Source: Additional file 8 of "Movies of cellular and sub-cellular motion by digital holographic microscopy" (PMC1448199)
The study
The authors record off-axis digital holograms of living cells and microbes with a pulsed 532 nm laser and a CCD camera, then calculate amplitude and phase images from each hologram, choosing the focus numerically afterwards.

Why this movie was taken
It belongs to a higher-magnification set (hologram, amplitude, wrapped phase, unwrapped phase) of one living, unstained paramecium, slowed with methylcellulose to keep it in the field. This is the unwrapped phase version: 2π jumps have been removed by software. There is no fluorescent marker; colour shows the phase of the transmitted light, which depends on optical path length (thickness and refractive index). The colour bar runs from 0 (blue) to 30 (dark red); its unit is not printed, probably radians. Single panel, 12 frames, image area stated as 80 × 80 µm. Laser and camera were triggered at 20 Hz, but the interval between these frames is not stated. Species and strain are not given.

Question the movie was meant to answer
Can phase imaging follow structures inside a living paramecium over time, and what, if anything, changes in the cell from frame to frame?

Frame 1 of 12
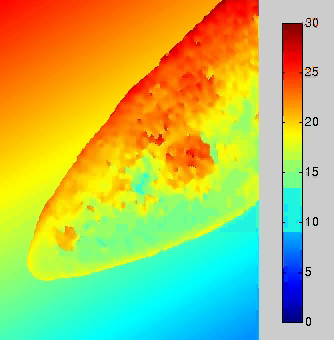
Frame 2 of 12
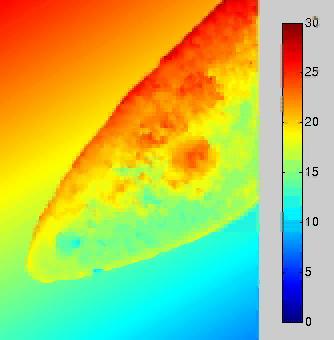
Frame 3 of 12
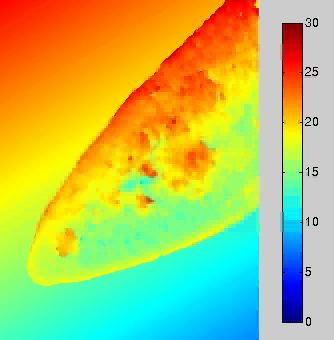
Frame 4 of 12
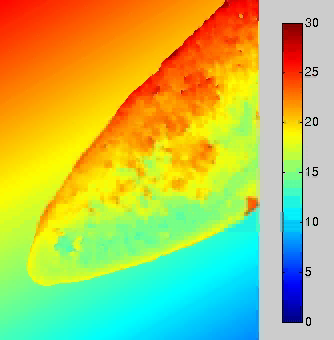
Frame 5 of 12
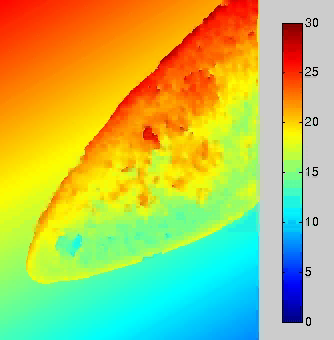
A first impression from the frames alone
One large internal body loses optical path within a few holograms while its neighbour keeps its own. Seen: the body has a dense core in frames 1-3, is much weaker in frame 4, and stays weak to frame 12. The high-phase region toward the upper margin and the pellicle outline stay put. My notes put the core fall at about 24 to 21.5, well under 2π and gradual in the companion wrapped phase, so an unwrapping flip is unlikely. If the holograms are 20 Hz pulses, most of the fall takes about 0.2 s. Inference: a food vacuole or other refractile body turning, sliding out from under other material, or moving in depth fits that speed better than digestion, which is known to take minutes or more. The background mentions no such event.

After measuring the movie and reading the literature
Fading body is a contractile vacuole emptying
In one paramecium, a round body about 10 micrometres across that fades over about eight holograms is best explained as the cell's water-pumping vacuole emptying, an event the source paper itself names.

The first reader saw a large round body inside a paramecium fade within a few frames while its neighbour did not. That is correct, for one event in one cell. In the unwrapped movie its core drops from about 22 to 21 on the colour bar between frames 3 and 4 while the upper mass, lower cell and background hold nearly steady. The companion movies are denser: 38 distinct holograms, of which the 12 unwrapped frames are an uneven selection.

Compared with the late holograms, one patch stands out. It is 10-11 um across at first, shrinks through 9.6, 8.2, 6.0, 4.7 and 3.7 um, and its summed phase is near zero by hologram 9. Its change exceeds that of 54 of 54 control discs. Images rebuilt from the raw holograms show the same decay at 11 of 11 depths. So it is neither an unwrapping error nor a focus change. A weaker remnant of about 0.4 rad lasts to hologram 16, and the margins drift slightly.

What the body is depends on the sign of the phase. From medium into cell, phase falls smoothly by about 6-10 rad at 7 of 7 margin sites in 38 of 38 holograms, both in the authors' phase and in my reconstruction. A cell is optically denser than dilute methylcellulose, so lower phase means more optical path here. The 'high-phase' body therefore has less optical path than its surroundings: it is watery, and the light gains path as it collapses. This reverses the first reader's title and rules against a dense food vacuole turning or moving in depth. While the body is large, a sphere with the measured deficit has an index about 0.02 below the cytoplasm. In holograms 7-8 the same sum gives implausibly high values, so the model holds only early on.

The best explanation is a contractile vacuole emptying. Shrinkage and sign are seen; the vacuole's identity is inferred. No pore, expelled fluid or refilling was seen, and amplitude shows no clear step. At 20 Hz the discharge would last about 0.4 s, but the interval of saved holograms is not stated.

The source paper already says it: the phase movie shows 'the shrinking of the contractile vacuole as it pumps out water'. None of its four figures shows this cell. Rapid systole is known in other ciliates, for example about 0.8-1 s in Vorticella. What remains new is a size curve for one discharge. The only other paramecium phase movie opened could not test repetition.

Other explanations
1. Dense food vacuole or refractile body turning, sliding or moving in depth (first reader), about 2%: wrong sign at 7 of 7 margin sites; summed phase is lost, not spread; none of 11 refocus depths restores it; of 54 control discs none changes as much, although some nearby granular areas also change. 
2. Unwrapping flip, under 1%: the decay is gradual in wrapped phase and in raw holograms.
3. Whole-image baseline or focus change, under 1%: upper mass changes by 0.25 rad or less and background is steady.
4. Small drift of the cell: real at the margins, but it does not explain a 10 um body vanishing in place; under 1%.
5. Another watery vacuole emptying or collapsing inside the cell, about 1%: not excluded by phase alone, since no pore was seen.

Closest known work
Nearest: PMC1448199, opened: the same event in the same movies, named by the authors; it lacks only measurements. 
PMC13731103, passages opened: Vorticella contractile vacuole with slow filling, then rapid systole of about 0.8-1 s; same process, different ciliate and method. 
PMC13332306, passages opened: Paramecium multimicronucleatum aquaporin of the contractile vacuole complex; background only. 
PMC7199005, abstract only: refractive index of a diatom vacuole; different organism. 
Left as new: only a size and phase curve and the sign, for one discharge. Six searches found no phase measurement of Paramecium systole, but the search covers only titles and abstracts of open papers.

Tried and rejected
Registration of S8 to S7 without free tilt was poor (0.34); free tilt and a body-centred window gave 0.83, because S8's background slope differs from S7's. In whole-frame registration the opposite sign scored nearly as well (0.475 against 0.490), so S8's sign rests on the body falling in both movies, not on that fit. A first refocus search (-80 to 80 um) missed the focus; widening it found 124 um. Refilling was sought in holograms 9-38: none above scatter. Radial canals were not established. Amplitude movie S6: no clear step. S4 as a repeat: not resolvable. The tip spot that flips in colour was not analysed.

